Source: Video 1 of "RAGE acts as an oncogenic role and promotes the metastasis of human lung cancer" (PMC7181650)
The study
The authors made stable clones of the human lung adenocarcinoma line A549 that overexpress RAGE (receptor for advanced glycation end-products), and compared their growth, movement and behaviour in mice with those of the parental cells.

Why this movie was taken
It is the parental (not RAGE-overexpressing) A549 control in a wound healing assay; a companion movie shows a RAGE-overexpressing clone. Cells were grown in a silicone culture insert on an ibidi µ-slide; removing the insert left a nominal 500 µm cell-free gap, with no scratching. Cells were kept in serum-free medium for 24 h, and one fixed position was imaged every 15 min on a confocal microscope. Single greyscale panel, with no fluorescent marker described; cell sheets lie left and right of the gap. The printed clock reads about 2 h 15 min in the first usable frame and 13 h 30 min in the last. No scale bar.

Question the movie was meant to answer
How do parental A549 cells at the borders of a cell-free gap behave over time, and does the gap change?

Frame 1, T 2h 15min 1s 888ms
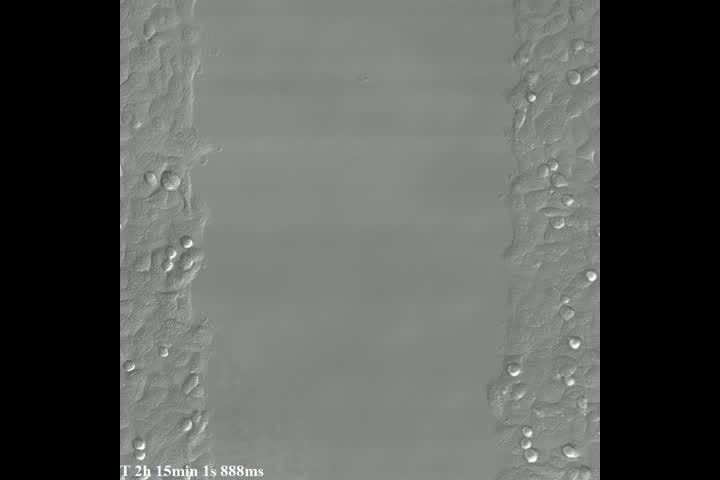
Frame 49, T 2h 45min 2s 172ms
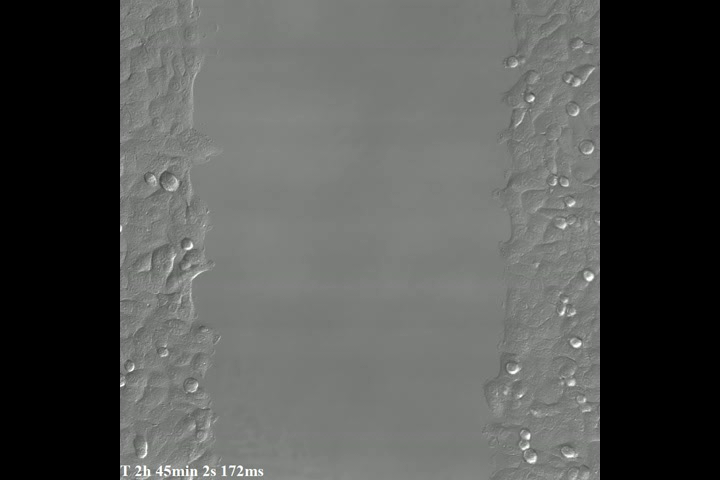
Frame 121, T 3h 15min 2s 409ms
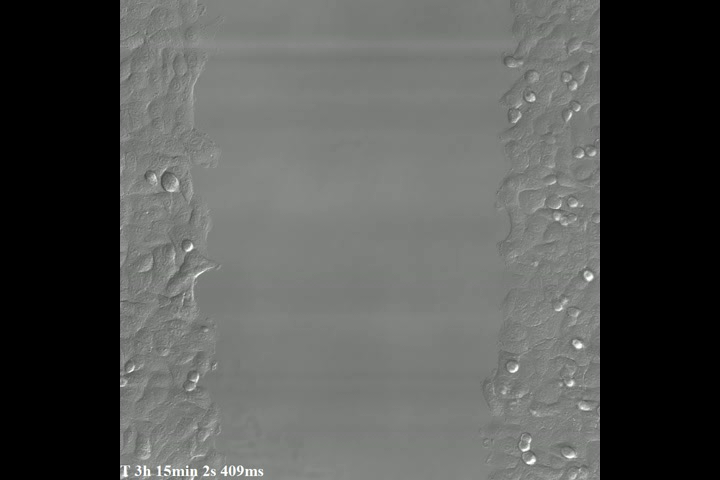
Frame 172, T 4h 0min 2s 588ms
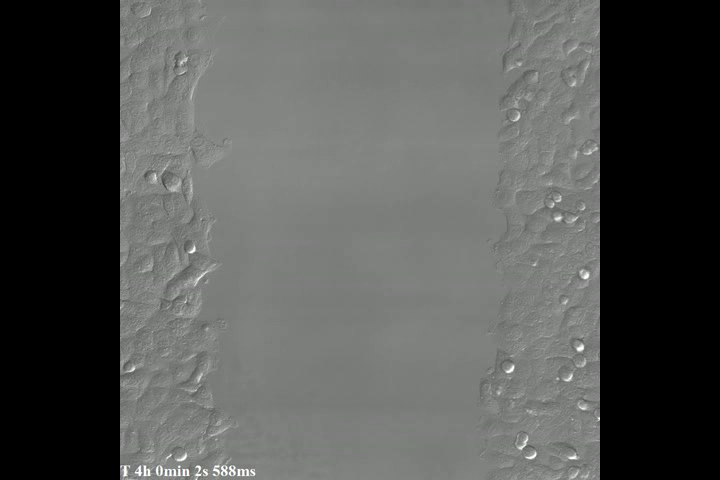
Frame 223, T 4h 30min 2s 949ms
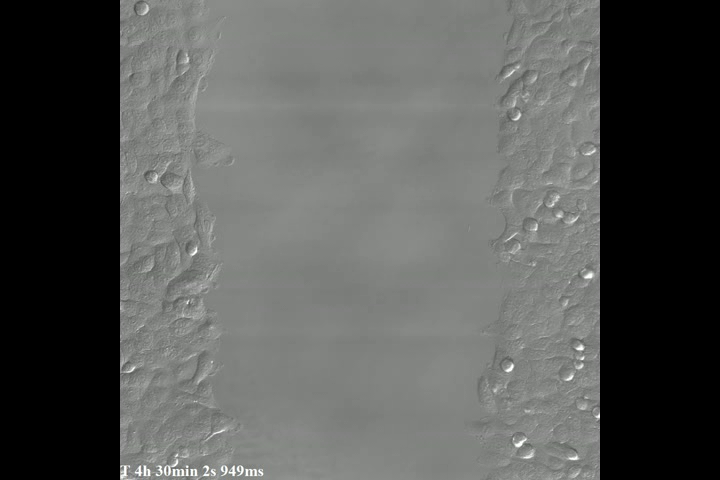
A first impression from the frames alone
A patch with almost no mitoses advances about as far as strongly dividing neighbouring stretches. Seen: cells above and below this patch round up and split throughout the movie, while the front rows of the patch stay smooth and show few or no rounded cells apart from one persistent bright sphere deep inside. By eye, its border still moves into the gap by a distance similar to that of the dividing stretches, and with a smoother edge. Inference: the patch is a natural control inside the movie, suggesting that local division is not needed for local advance and that crawling, spreading or pushing from deeper cells can suffice. The notes said the movie could not separate division from crawling; a regional comparison could narrow this down. Caveats: divisions behind the field are unseen, neighbours may drag the patch along, and the contact sheets are low resolution here.

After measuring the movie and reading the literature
Smooth patch advances without clear front-row divisions
One smooth stretch of a lung cancer cell sheet moved into an empty gap, at about three quarters of its neighbours' pace, with no clear cell division in its front rows, but such divisions were so few everywhere that an empty stretch is expected by chance and is no natural control.

A549 sheets on either side of a gap creep inward over 11.25 h. The first reader picked out a smooth patch on the right sheet as almost free of division yet advancing as far as strongly dividing neighbours, and proposed it as a natural control. That control does not hold: the patch is no emptier than chance allows.

The smooth look is real: round-body occupancy in its two bands is the lowest of 22. Within 60 px of its edge I counted 0 of the right sheet's 11 clear front-row divisions. The zero is fragile. An ambiguous blebbing cell lies inside the zone, another on its border, and a clear division 5 px below. Deeper, the patch holds 4 of the sheet's 32 divisions.

With 1.74 front-row events expected, zero has p = 0.15, and an empty window this size appears in 97% of random placements. Changing the depth cut or adding ambiguous cells leaves p at 0.12-0.30. Nor are all neighbours strongly dividing: below the patch the front-row counts are 1, 0 and 0, and one band full of round cells shows no clear division.

The patch advances 44 and 51 px, against a right-sheet median of 59: about 70-80% across four edge thresholds. It lags early and keeps pace later.

Tissue speed falls with depth. A tracked block moved 34 px at its front and 13 px at its rear, an area gain of 1.36. This favours a front that moves and stretches over one pushed from behind. The cause is untested: no forces, densities or inhibitors. Counting against equality, the patch stretched less than its immediate neighbours (1.65 and 1.56).

Over both sheets, 9 of 22 bands had no clear front-row division and advanced a median 54 px; the other 13 advanced 53 px (p = 0.74). So in this movie edge stretches did advance without clear local front-row division. Counts of 0-3 per band cannot exclude a modest effect, and occupancy rose with advance (rho 0.40, p 0.06).

Video 2 gave no valid test: the automatic finder recovered only 17 of 62 known events. All counts are by one unblinded observer.

The source text and figures I examined, including Fig. S2, hold no such analysis. The general point is known: mitomycin-treated MDCK sheets migrate for a day or more (PMC5990758), and A549 gaps have been assayed with mitomycin C (PMC12162329). Only this underpowered tally is new. Blinded counts over many fields, with mitotic block, would be the proper test.

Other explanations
These can act together, so figures do not sum to 1.
1. The patch is a distinct non-dividing domain, a usable natural control: 5%. For: smoothest of 22 areas; below expectation in every version of the count. Against: p 0.12-0.30, scan 0.94-1.00, 4 deeper divisions, an ambiguous front-row cell.
2. Pushing from divisions or crowding behind is the main driver: 10%. For: the rear line moved 13 px forward; 4 deeper divisions. Against: speed falls with depth and the block stretched 1.36-fold, where pushing predicts compression. Cells beyond the field are unseen.
3. Neighbours drag the patch: 25% as a contributor. For: neighbours lead, the patch lags early. Against: its side boundaries shifted only 2-3 px vertically. Forces not measured.
4. Fewer divisions slow the patch: 15%. For: it has fewer and advances 70-80% of the median with less stretch than neighbours; occupancy trend p 0.06. Against: 9 zero-count bands advance as far as the 13 others (54 and 53 px); right 400-440 advanced 68 px and left 290-360 advanced 66-68 px with none in front.
5. Edge-detection artefact: excluded for the existence of an advance (four thresholds; kymograph), but its size varies, 31-44 px in the upper patch band.

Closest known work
Nearest opened: PMC5990758 (Tlili 2018). MDCK sheets with division blocked by mitomycin C migrate for a day or more; velocity falls and density rises away from the front. Same: advance without division, fast front. Differs: drug block, other cell line, strips. It argues against purely passive stretching and says that at equal density proliferating sheets are faster.
PMC12162329 (opened): A549 scratch gaps with mitomycin C, with and without hAAT; hAAT still speeds closure. Differs: scratch, 5% serum, no regional map.
PMC4174518 (opened): Caco-2 in a 500 um insert gap with EGF or mitomycin C; no local comparison of division and edge.
Abstract only: PMC3053312 (crawling alone can close wounds); PMC13404738 (growth-driven closure of millimetre gaps, a counterexample).
Left as new: only a band-by-band division and advance tally in one untreated A549 movie, underpowered.

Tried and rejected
A first edge finder misplaced the faint patch border; replaced by a stripe-corrected one at four thresholds. A first PIV script gave no output; rewritten. Round-body occupancy as a division proxy: rho 0.40, p 0.06 in the main movie, 0.02 in Video 2; it also counts persistent and piled spheres, so it was not used to infer division. A template division finder meant as an unbiased check and for Video 2 recovered 17 of 62 known events and was rejected; in the patch zone it flagged only candidates already judged ambiguous or clear, or a bright spot recurring near y 257. The tracked window at right y 60-130 includes a protruding cell and is distorted.

